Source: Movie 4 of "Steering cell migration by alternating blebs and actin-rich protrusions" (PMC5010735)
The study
The authors transplant single mesendoderm progenitor cells into zebrafish embryos during gastrulation, film them migrating, and ask how the protrusions they form relate to their paths. They distinguish blebs (spherical, initially without actin) from actin-rich protrusions (actin present throughout expansion).

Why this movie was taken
It is the example for donor cells injected with a morpholino against ezrin, a protein that binds the actin cortex to the plasma membrane. Donors also received cyc mRNA to induce mesendoderm fate. Hosts in these experiments are MZoep mutants, which lack their own mesendoderm progenitors. Green is Lifeact-GFP (filamentous actin). Red is plasma membrane (GPI-RFP) according to the caption, but the methods describe a cytoplasmic Alexa dextran; which is right is unsure. The white line is probably the track of the cell's centre of mass, as in a related figure. Single panel, two-photon, 63x, frames 10-25 s apart, 6-8 h post-fertilization. Clock in min:s, last frame 30:20. Scale bar 10 µm.

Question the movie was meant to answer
What protrusions does a cell with reduced Ezrin form, where and how often, and how does it move?

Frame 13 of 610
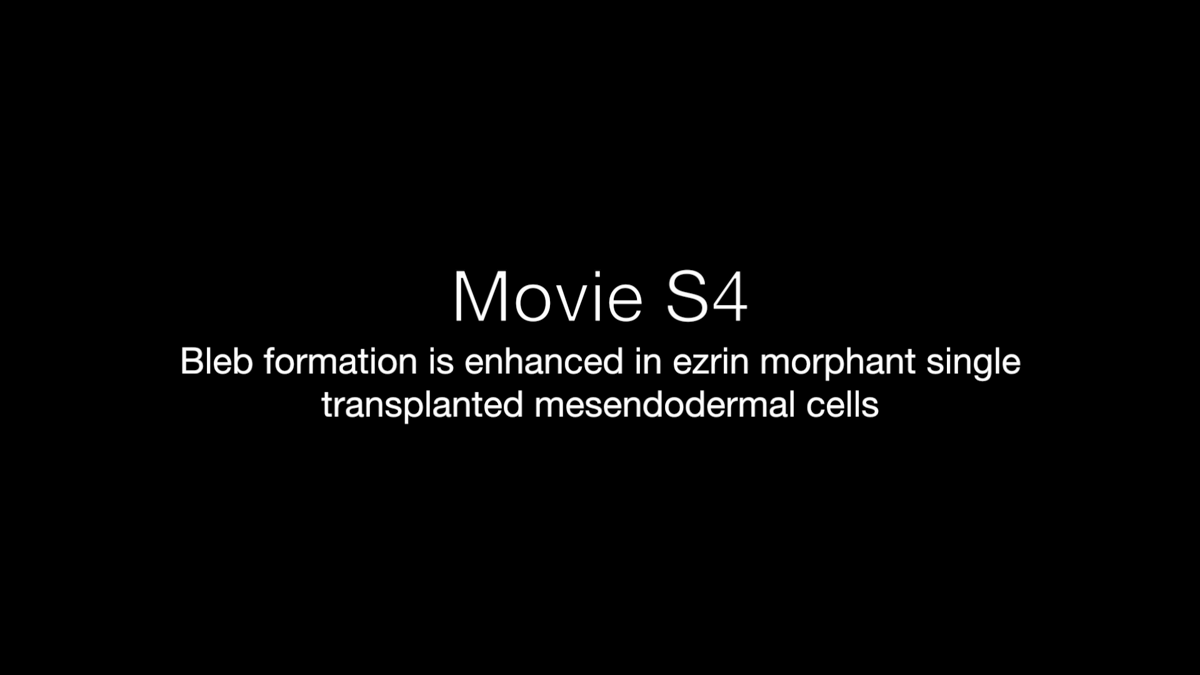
The system is a single mesendoderm progenitor crawling through a gastrulating zebrafish embryo. In such cells a thin actomyosin cortex lies under the plasma membrane and squeezes the cytoplasm, while Ezrin, once activated, links cortical actin to the membrane. From other work, a bleb starts where the membrane detaches or the cortex breaks: pressure inflates a round bulge that at first lacks actin, then a new cortex assembles and usually pulls it back. Actin-rich protrusions instead are pushed out by polymerization, so filamentous actin fills them as they grow. Lifeact-GFP should separate the two.

The donor cell was driven to mesendoderm fate by cyc and depleted of Ezrin by morpholino, probably only partly. Its MZoep host lacks mesendoderm progenitors of its own, so it migrates without neighbours of its kind. Weaker membrane attachment should make detachment easier; whether the extra blebs form at the front or all around, and whether they displace actin-rich protrusions or make the path less straight, is what the movie can test.

No cell is visible yet: the frame is a title card stating that blebbing is enhanced in ezrin morphants. That is the authors' conclusion, and the cell's starting shape, cortex and polarity remain unknown.

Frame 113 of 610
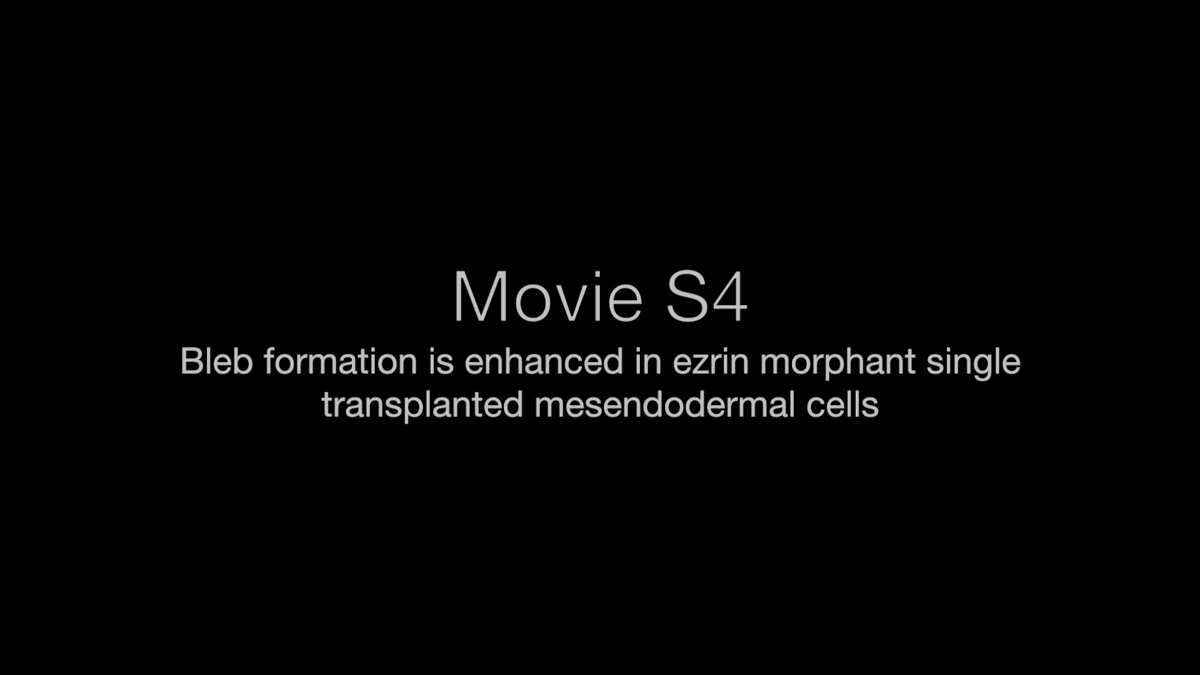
The cell has still not appeared: only the title card is present, now fading, so this interval says nothing about Ezrin-depleted behaviour, and no biological time can be assigned to it. Whether the cell blebs at all remains untested by this movie.

When the cell comes into view, the most useful evidence will be the order of events at its edge. A bulge that rounds out before Lifeact-GFP reaches its rim would point to membrane detaching from the cortex, as expected if Ezrin is scarce; one filled with filamentous actin from the start would point to polymerization. With 10–25 s between images, a bleb could inflate and begin rebuilding its cortex between two of them, since in other cells inflation takes seconds to tens of seconds, so some blebs may look actin-lined when first caught. A single morphant cell without a control alongside also cannot by itself show that blebbing is enhanced.

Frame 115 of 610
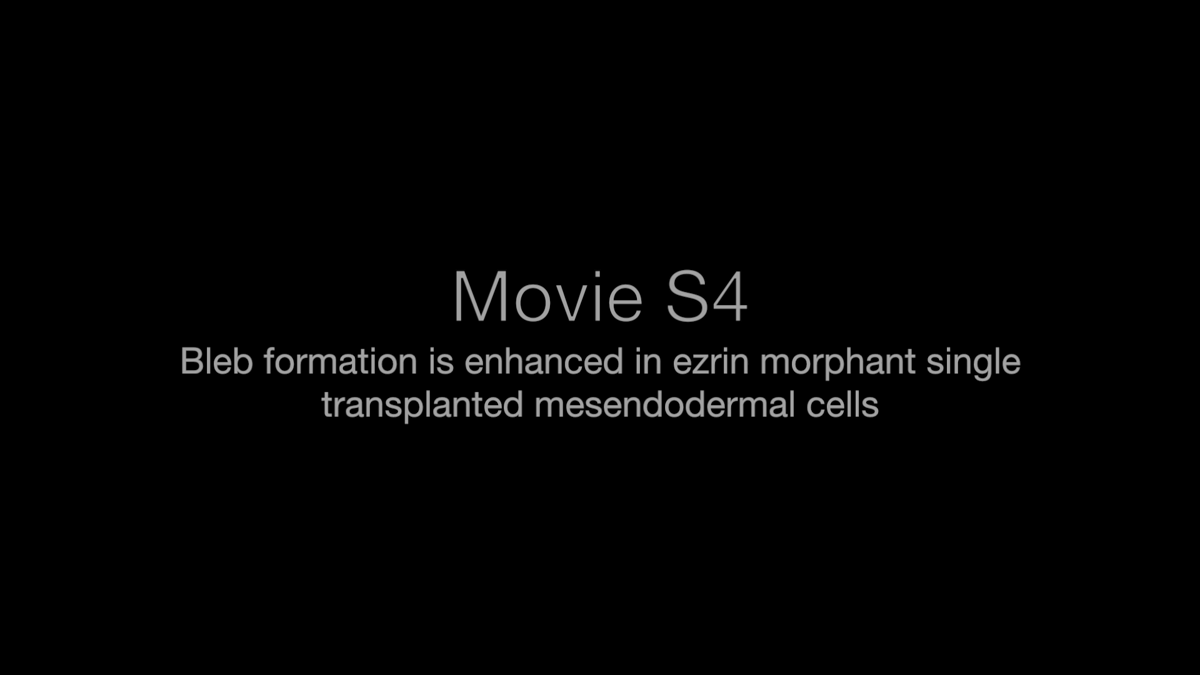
The Ezrin-depleted cell is still not in view: only the fading title card is present, so this interval shows no protrusion, no movement and no elapsed biological time. The claim that blebbing is enhanced remains the authors' statement, untested by anything seen so far.

One further point matters for reading the cell when it appears. Ezrin loss need not act only by loosening the membrane from the cortex. Blebbing also depends on cortical tension and the pressure it generates, so a cell with normal attachment but stronger myosin contraction could bleb just as much. Lifeact-GFP reports filamentous actin, not myosin activity or attachment strength, so the movie can show whether bulges begin without actin but cannot by itself say which of these causes started them.

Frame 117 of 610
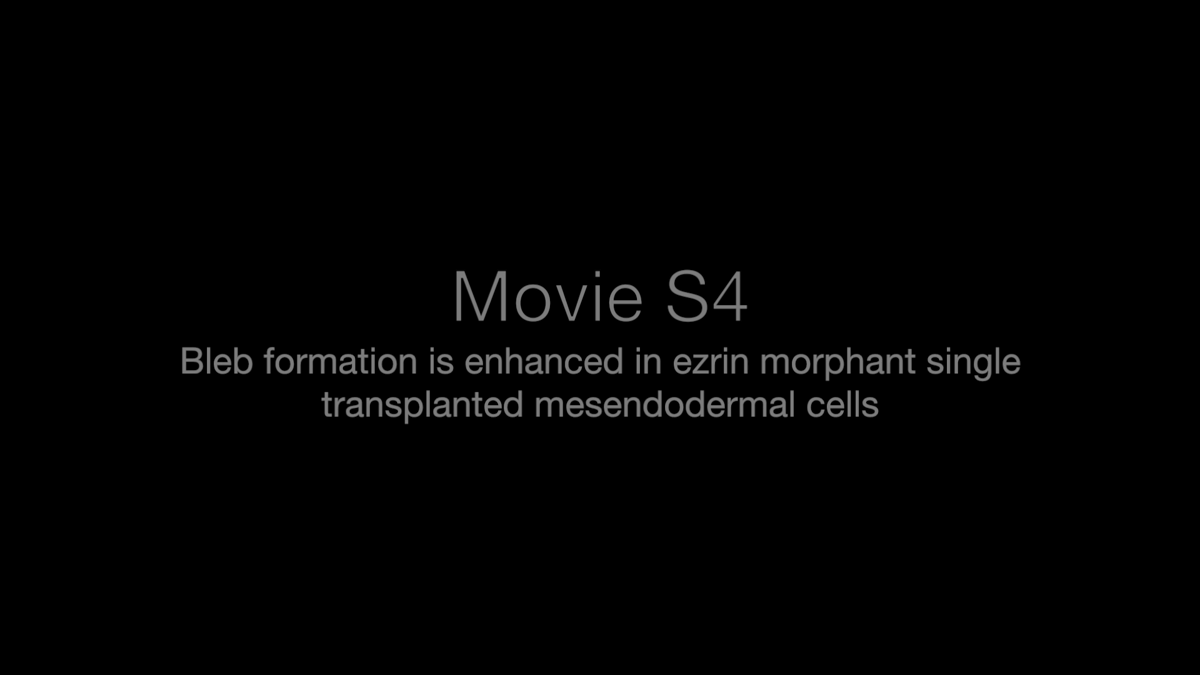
The Ezrin-depleted cell has still not come into view: the title card is only fading further, so no protrusion, displacement or biological time can be read from this interval, and the enhanced blebbing it announces remains the authors' claim.

One point bears on how the second marker should be read once the cell appears. If it labels the plasma membrane, a fresh bleb should show as a membrane outline standing clear of the Lifeact-GFP cortex; if it is a cytoplasmic dextran, the bleb should instead look like a rounded pocket filled with cytoplasm beyond that cortex. Either would reveal a bulge that lacks filamentous actin at first, but only the membrane marker would show the detached membrane directly. The cell's own staining, rim or filled interior, should help settle which was used.

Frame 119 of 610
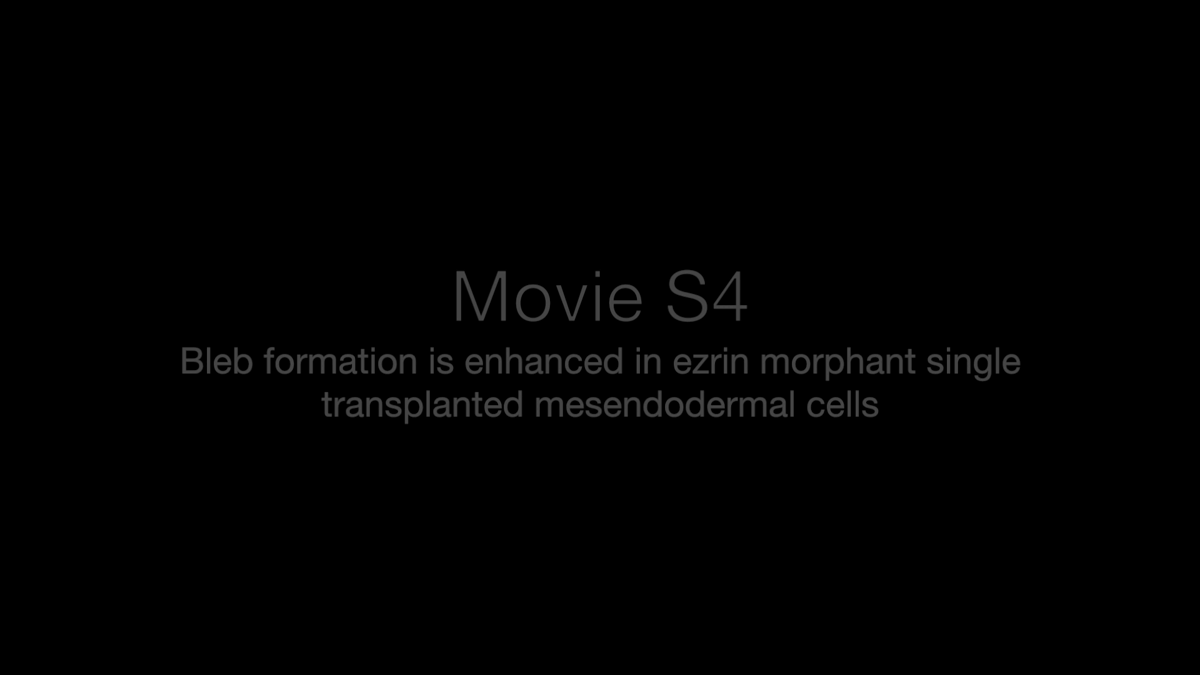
The Ezrin-depleted cell has yet to appear: only the title card is present, dimmer than before, so this interval shows no protrusion or movement and leaves the claim of enhanced blebbing untested.

One distinction will matter once the cell is visible: blebbing more is not the same as migrating by blebs. A bleb carries a cell forward only if cytoplasm flows into it and the new cortex holds the gained ground, or the rear follows. A bleb that is simply pulled back leaves the cell body where it was, and blebs pointing in varied directions could turn the cell rather than advance it. Comparing where bulges form with the later path of the cell body should help separate these outcomes, although a match between them would not prove that the blebs drove the movement.

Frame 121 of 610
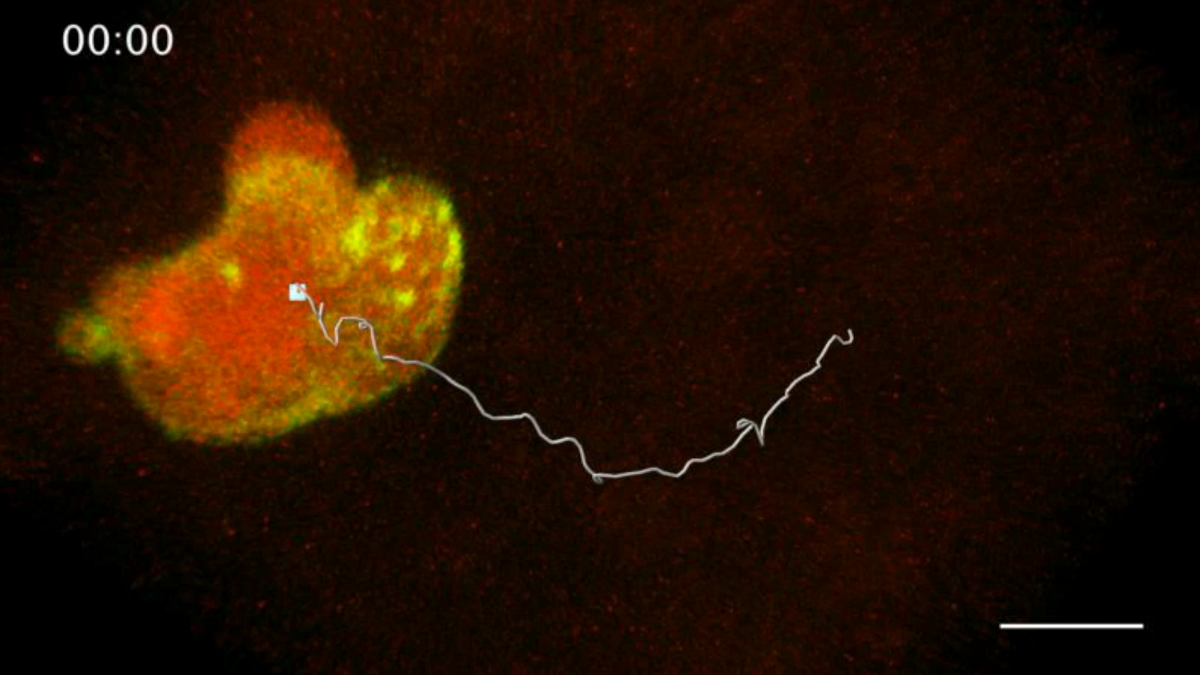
The Ezrin-depleted cell is already blebbing when the clock starts. One rounded bulge, about 9 µm wide, carries a band of Lifeact-GFP across its base but little in its cap. That is what is expected if membrane has ballooned past the old cortex and no new one has formed, though a single image does not show the inflation.

Beside it, a second broad lobe has filamentous actin along its rim and in scattered patches. It could be an older bleb rebuilding its cortex or an actin-rich protrusion; its history is unseen. At the opposite end is a small actin-bearing knob, possibly a retracting remnant.

The second marker fills the cell body and the bleb cap without a distinct rim, which favours cytoplasmic dextran over GPI-RFP, unless projection through depth blurs a membrane signal.

The track, drawn in full in advance, leads out on the side of the actin-bearing lobe, while the actin-poor bleb points off to the flank. Net displacement ahead is roughly 40 µm, so the cell is not immobilized.

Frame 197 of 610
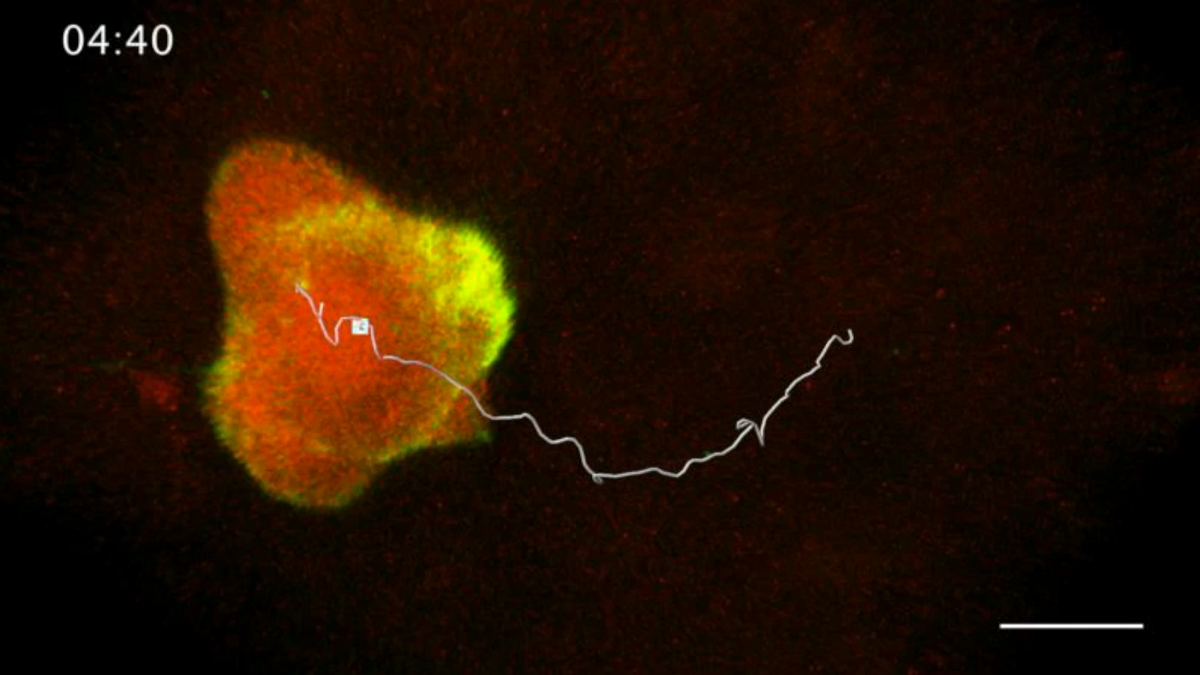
The Ezrin-depleted cell is blebbing around much of its perimeter, and some of its blebs appear to travel. The first bleb gained Lifeact-GFP within about 40 s. A bare bulge opened on the neighbouring lobe at 00:42 and extended down the path-facing side to the opposite flank by 01:24, with actin lining the sites behind it. A second crossed that flank the other way, from near the rear at 02:06 to the path-facing side by 02:48. Detachment may spread along the membrane while cortex rebuilds behind it, though separate blebs could look alike. An actin band at this bulge's base persisted after its rim gained actin by 03:02, suggesting that the old cortex lingered while a new one assembled.

Actin-rich activity persists too: a thin spike from about 02:06, then a broad actin-filled margin. The path-facing site, bulging again by 03:30, is now densely actin-lined, through either bleb recortication or a new polymerization-driven protrusion.

The cell's centre moved only about 5 µm net along a path three times longer, probably because pushes in different directions partly cancel. The rear knob thinned to a thread, leaving a small marker-containing remnant behind, perhaps a broken adhesion or tether.

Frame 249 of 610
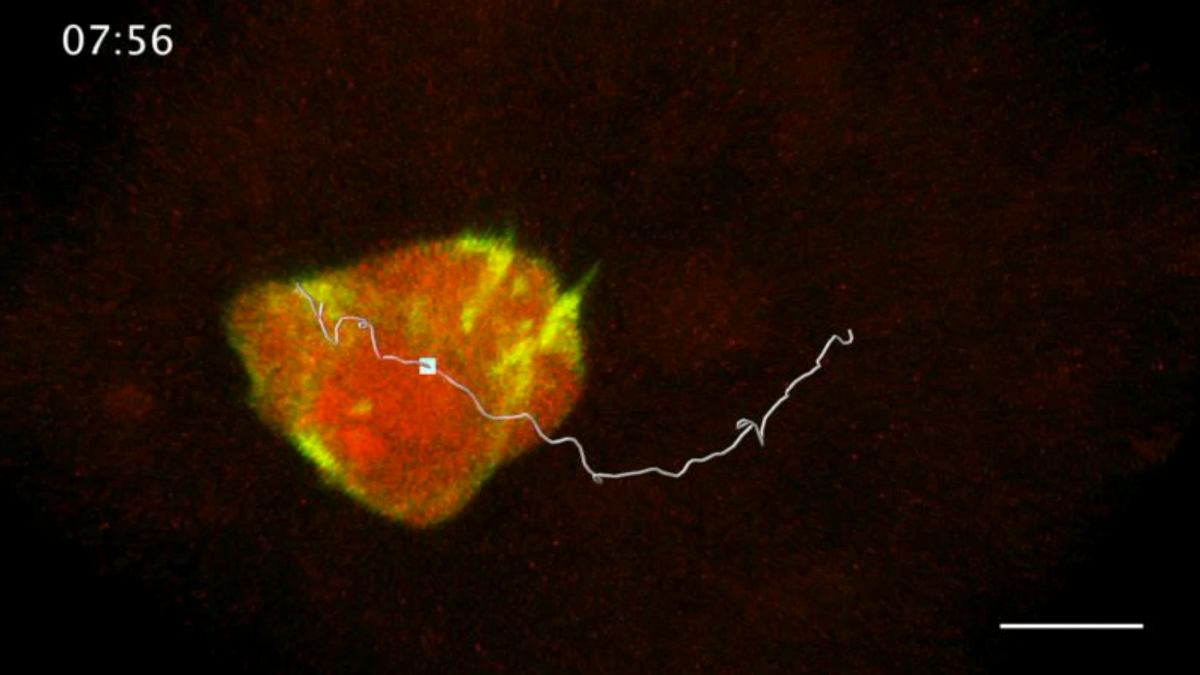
The Ezrin-depleted cell is now combining blebs with a persistent actin-rich front. Lifeact-GFP stays concentrated on the side facing the later path, where spikes appear by 06:18 and remain through 07:56. Their shape and actin content point to polymerization, probably of bundled filaments, so reduced Ezrin has not abolished this mode.

Blebbing continues around this front and elsewhere. An actin-poor bulge beside the front at 05:08 has an actin-bearing rim by 05:36. A broader bulge on one flank at 05:36 keeps an actin band at its base; by 06:18 the rim has gained some actin while the band fades, and by 06:46 the rim is clearly lined. The old cortex is thus replaced outward in about a minute. On the other flank a bare margin reaches the front at 06:32 and has shifted to the rear by 07:28, while actin returns nearest the front; detachment may be spreading backward there. Small bare bulges flank the front spikes by 07:28 and 07:56.

The centre advances about 6 µm in just over 3 minutes, more directly after 06:18. The stable front may bias movement, but front blebs and the loss of the rear thread could contribute too.

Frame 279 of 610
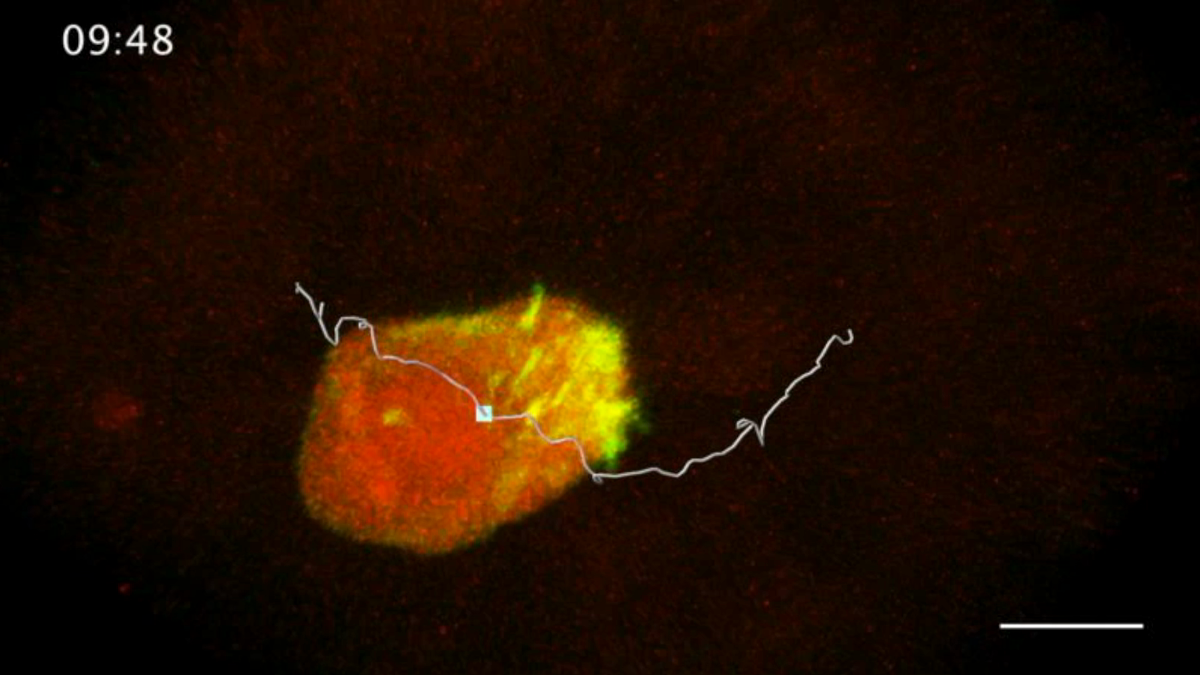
The Ezrin-depleted cell has become clearly polarized, and its centre now advances about 5 µm in under 2 minutes, faster than before. The rear follows: its projecting lobe is drawn in mainly by 08:24, and its bright Lifeact-GFP band fades by about 09:06. Rear contraction or release of an attachment could explain this, but neither is labelled.

Filamentous actin gathers into a dense, streaked mass at the front. Blebs appear to feed this front as well: the actin-poor bulge beside the spikes gains an actin rim by 08:10 and is part of the lined margin by 08:24. Another small actin-poor bulge at the leading edge by 09:06 carries dense actin by 09:48. Neither gives back its ground, so blebbing and polymerization probably both extend this front, without showing which drives the body forward.

The rear becomes smooth, rounded and actin-poor, perhaps because the cortex there is thin; no distinct rear bleb is evident.

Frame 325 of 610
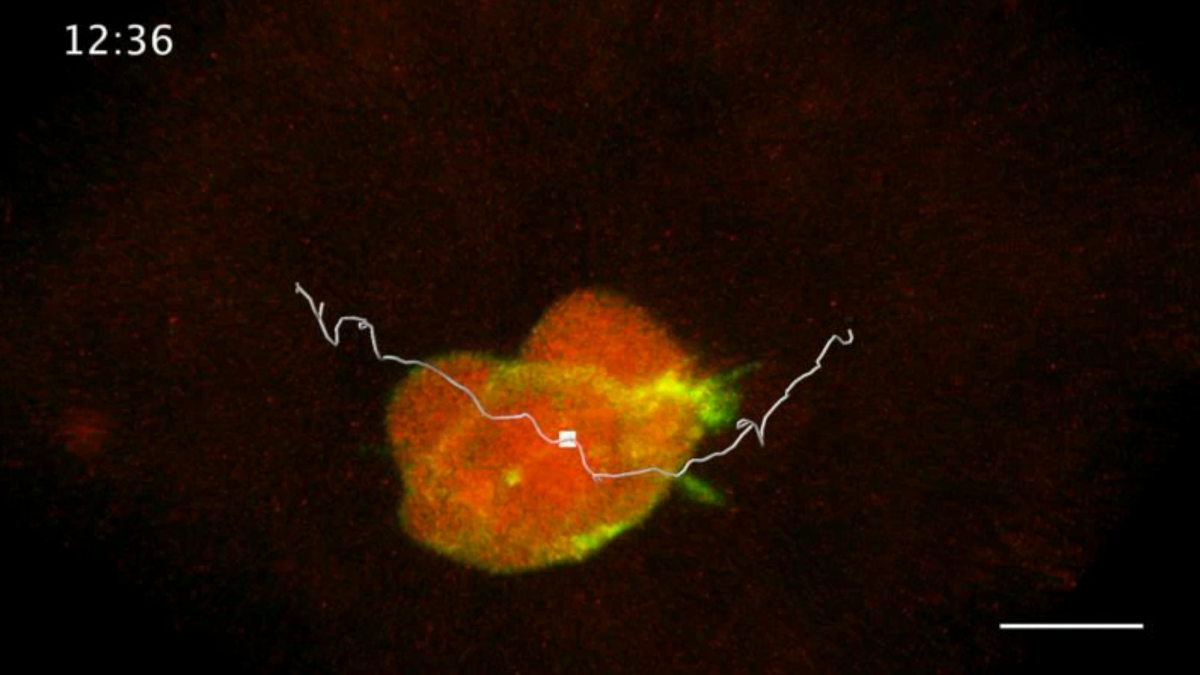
The Ezrin-depleted cell keeps an actin-rich front while blebbing returns behind it, first along one flank and then at the rear that had looked bleb-free. A slight bare bulge at the shoulder of the front at 10:16 is followed by a larger one farther back on that flank at 10:44, whose rim has gained actin by 11:12. A bare margin outside an actin arc then covers the opposite flank and rear at 11:26, and the rear edge gives back about 2 µm by 11:40.

By 11:12 the broad front has narrowed into a tapered tip dense with filamentous actin. Spikes persist there, and another projects on the front's flank by 12:36, suggesting continued polymerization.

At 12:08 an actin-poor bulge sits at the rear flank outside an actin line; by 12:36 it has a thin actin rim, so its cortex is probably being rebuilt. Within the same 28 s, a much larger bleb, about 11 µm wide, appears just behind the front, nearly bare of actin beyond a band at its base. Pressure can thus still detach membrane close to dense actin.

The centre advances about 6 µm in 2:48 and the rear catches up by 12:36. Most of this precedes the large bleb, which points sideways to the path, so that bleb cannot explain it.

